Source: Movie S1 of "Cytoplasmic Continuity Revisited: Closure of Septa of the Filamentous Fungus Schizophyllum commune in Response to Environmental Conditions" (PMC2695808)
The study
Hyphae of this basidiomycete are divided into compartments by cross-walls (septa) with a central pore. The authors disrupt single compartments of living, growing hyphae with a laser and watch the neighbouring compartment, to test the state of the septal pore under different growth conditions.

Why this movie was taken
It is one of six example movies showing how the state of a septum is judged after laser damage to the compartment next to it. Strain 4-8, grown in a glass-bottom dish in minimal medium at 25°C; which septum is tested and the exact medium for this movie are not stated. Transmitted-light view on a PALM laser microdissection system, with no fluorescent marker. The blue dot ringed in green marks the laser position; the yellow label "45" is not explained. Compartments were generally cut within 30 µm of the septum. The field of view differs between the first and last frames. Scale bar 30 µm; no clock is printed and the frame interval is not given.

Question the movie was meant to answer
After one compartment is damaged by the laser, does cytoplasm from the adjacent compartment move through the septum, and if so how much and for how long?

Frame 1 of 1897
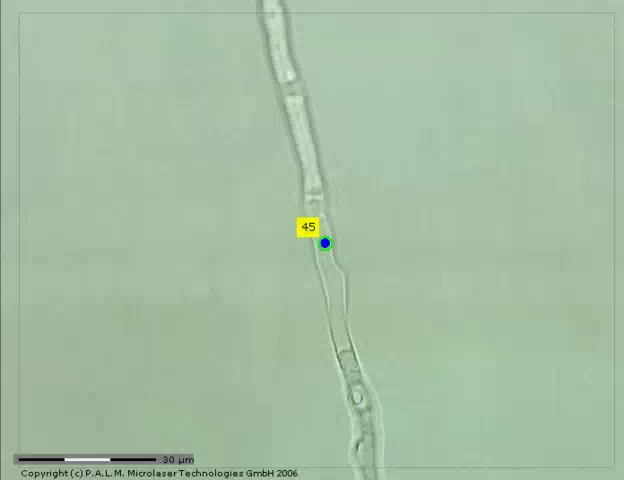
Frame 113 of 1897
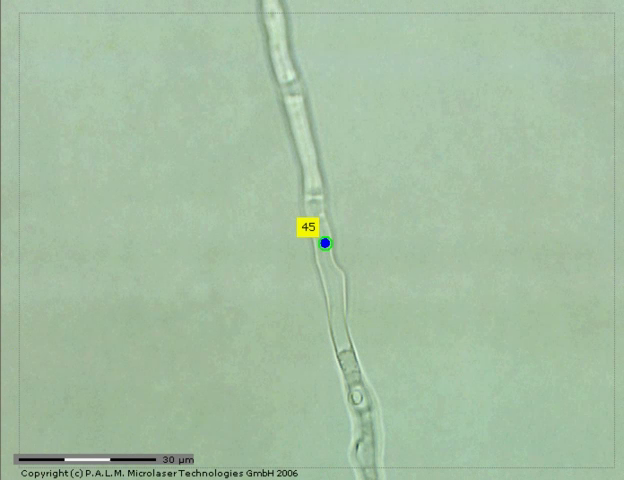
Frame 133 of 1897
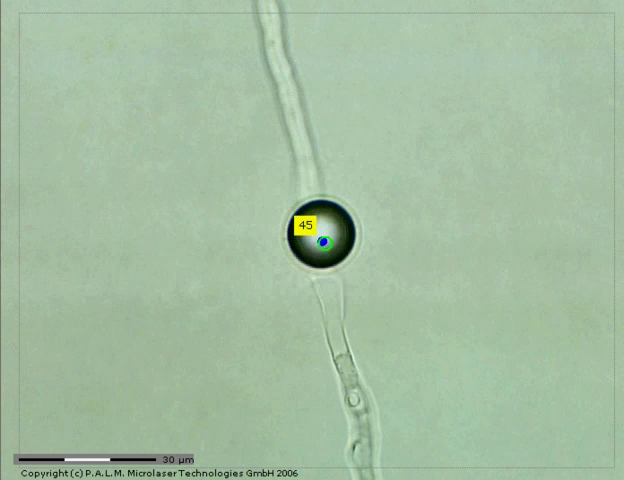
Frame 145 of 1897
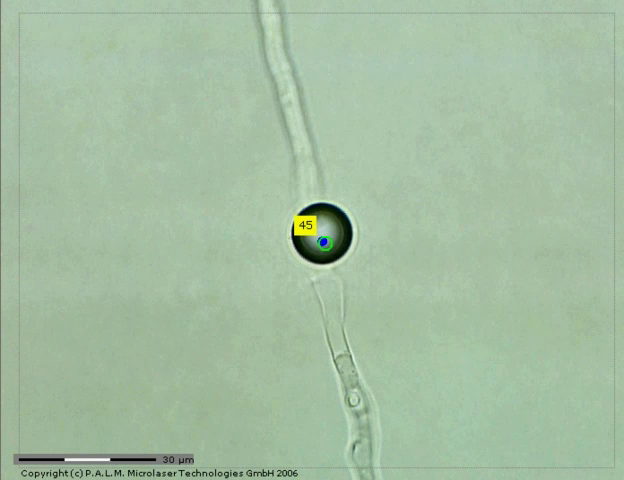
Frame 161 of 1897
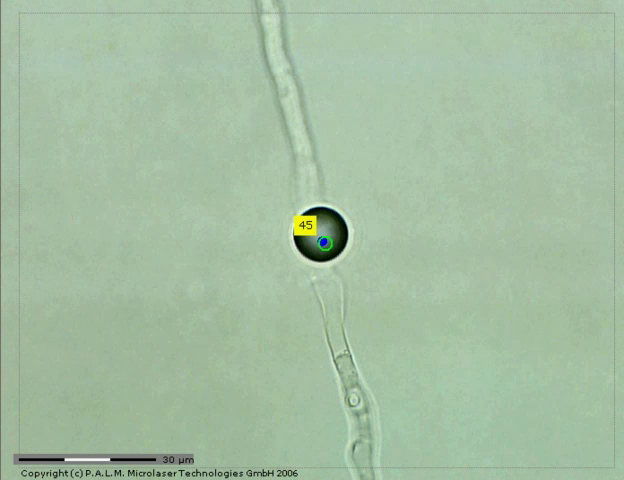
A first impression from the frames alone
The pre-cut transverse bar, the pinned edge of the bubble and the final packed plug all lie at about the same place, so an open septum that later clogged may have been misread as a cytoplasmic bridge. Frames show a sharp bright bar across the hypha about 10-11 µm tipward of the mark until the cut. The tipward edge of the shrinking bubble stays near that level. The last granules and small vacuoles pack about 8-15 µm from the mark (frames 488-605), and refractile material still closes the tube end there at 813-867. My notes called the bar a bridge between vacuoles because it vanished together with a second gap farther tipward. However, the bubble reached the bar's position and could have hidden or damaged a real cross-wall. If the bar was a septum with an open pore, the fast outflow is trans-septal leakage lasting more than 450 frames and ending in plugging, and the tested septum could be this one. Against this, no crossbar is seen there while granules pass, and the second gap vanished too.

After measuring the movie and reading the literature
Bright bar was probably not a cross-wall
In one fungal thread, a bright bar beside a laser cut was gone by the first sampled frame after the cut and particles then crossed its place without visible narrowing, so it was most likely material between vacuoles; the wall the authors tested lies on the other side of the cut.

The first reader asked whether the bright bar tipward of the laser mark was an open septum, so that the outflow in Movie S1 was leakage through its pore, ending in a plug. This is one hypha and one cut. Three things could not be tested: there is no wall stain, frames 130-132 were not decoded, and my motion maps failed to show a funnel even at known open septa in S3 and S5.

The bar is real. Until frame 129 it spans the tube about 10.5 µm from the mark, with contrast about 30 against 3-4 in plain tube. The late clump is real too: flow slows from about frame 560, stops by about 650, and granular material closes the mouth within about 2 µm of the old bar. The bubble edge is not pinned; it recedes 2 µm and returns.

The open-septum reading is not supported. The bar and a second gap, 23 µm farther tipward and outside the bubble, are both gone between sampled frames 129 and 133. In frames 365-480, with the tube walls in focus, no bar crosses the tube. Four of four real walls measured remain visible after the cut: S1 basal, S2, S3 and S5, the last two open. Moving material fills 2.8-3.3 µm of width at the bar site, as above it. Figure 2A-D is this hypha, and its asterisk marks the wall on the basal side of the cut; the paper classes Movie S1 as closed.

Some measurements point the other way. The bar site keeps a residual of 7.5 in frames 373-480, above every other tube position (maximum 3.4), though down from 32; the images place it in mottling and a localised blob at the broken mouth. The gap site keeps a faint residual as well (4.3). S5's true septum scores only 5 when out of focus before the cut, so a blurred view can hide a wall; the argument rests on the in-focus frames.

The best account is cytoplasm or membranes between vacuoles inside the damaged compartment. That identity is inference. When the compartment emptied, late granules and small vacuoles jammed at its broken mouth, which lies near the old bar, so their coincidence needs no septum.

A wall ruptured by the bubble between sampled frames remains possible (about 7%), but would not be an open pore that later clogged. The finding does not challenge the paper: its tested septum is elsewhere, and nothing beyond an unmentioned, transient bar in one hypha is left as new.

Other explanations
(a) Open septum at the bar, leaking then plugging (first reader): about 5%. For: straight wall-to-wall bar before the cut; plug near it; residual 7.5 at the site. Against: no wall-to-wall bar in focus afterwards, no narrowing, loss together with the second gap, and the paper marks another septum. 
(b) A real septum destroyed by the cavitation bubble between frames 129 and 133: about 7%. For: the bubble edge came within about 1 µm of the bar; frames 130-132 unseen; explains both absence and full-width flow; residual material at the mouth could be remnants. Against: side walls remain to about y 203, and the distant gap went in the same interval. This would not be an open pore that clogged. 
(c) Intact septum hidden by defocus: about 2%, and part of (a) if its pore was open. In frames 365-597 the tipward walls are sharp, and the basal septum, though defocused, scores 14-18. S5 shows that stronger defocus can hide a wall.

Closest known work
PMC2695808 (source, opened): same hypha in Fig. 2A-D; identifies a different, closed septum as the tested one. What is left unreported is only the bar, its loss and the jam at the cut mouth, in one hypha. 
PMC5519613 (opened, passages): laser dissection of Aspergillus niger compartments with cytoplasm loss; an ascomycete with Woronin bodies, about septal sealing and regrowth, not a bar or cut-end jam. 
PMC5656841 and PMC10023807 (search openings only, not opened): wound-induced plugging of septal pores in ascomycetes. 
Five searches returned nothing on a vacuole bridge mistaken for a septum; this covers open PMC titles and abstracts only.

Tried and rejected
My earlier statement that the bar site is flat after the cut was too strong: the null comparison finds a residual, which the split-width profiles and averaged images then show is not a wall-to-wall bar. Streak speeds by correlation were noisy in the fast phase (r mostly below 0.4) and are used only for the late slowing. First bar tracking flipped between the bar and the edge of the bright stretch above it and was discarded. Motion maps at open septa in S3 and S5 showed no usable funnel. S4 and S6 septa were only inspected.

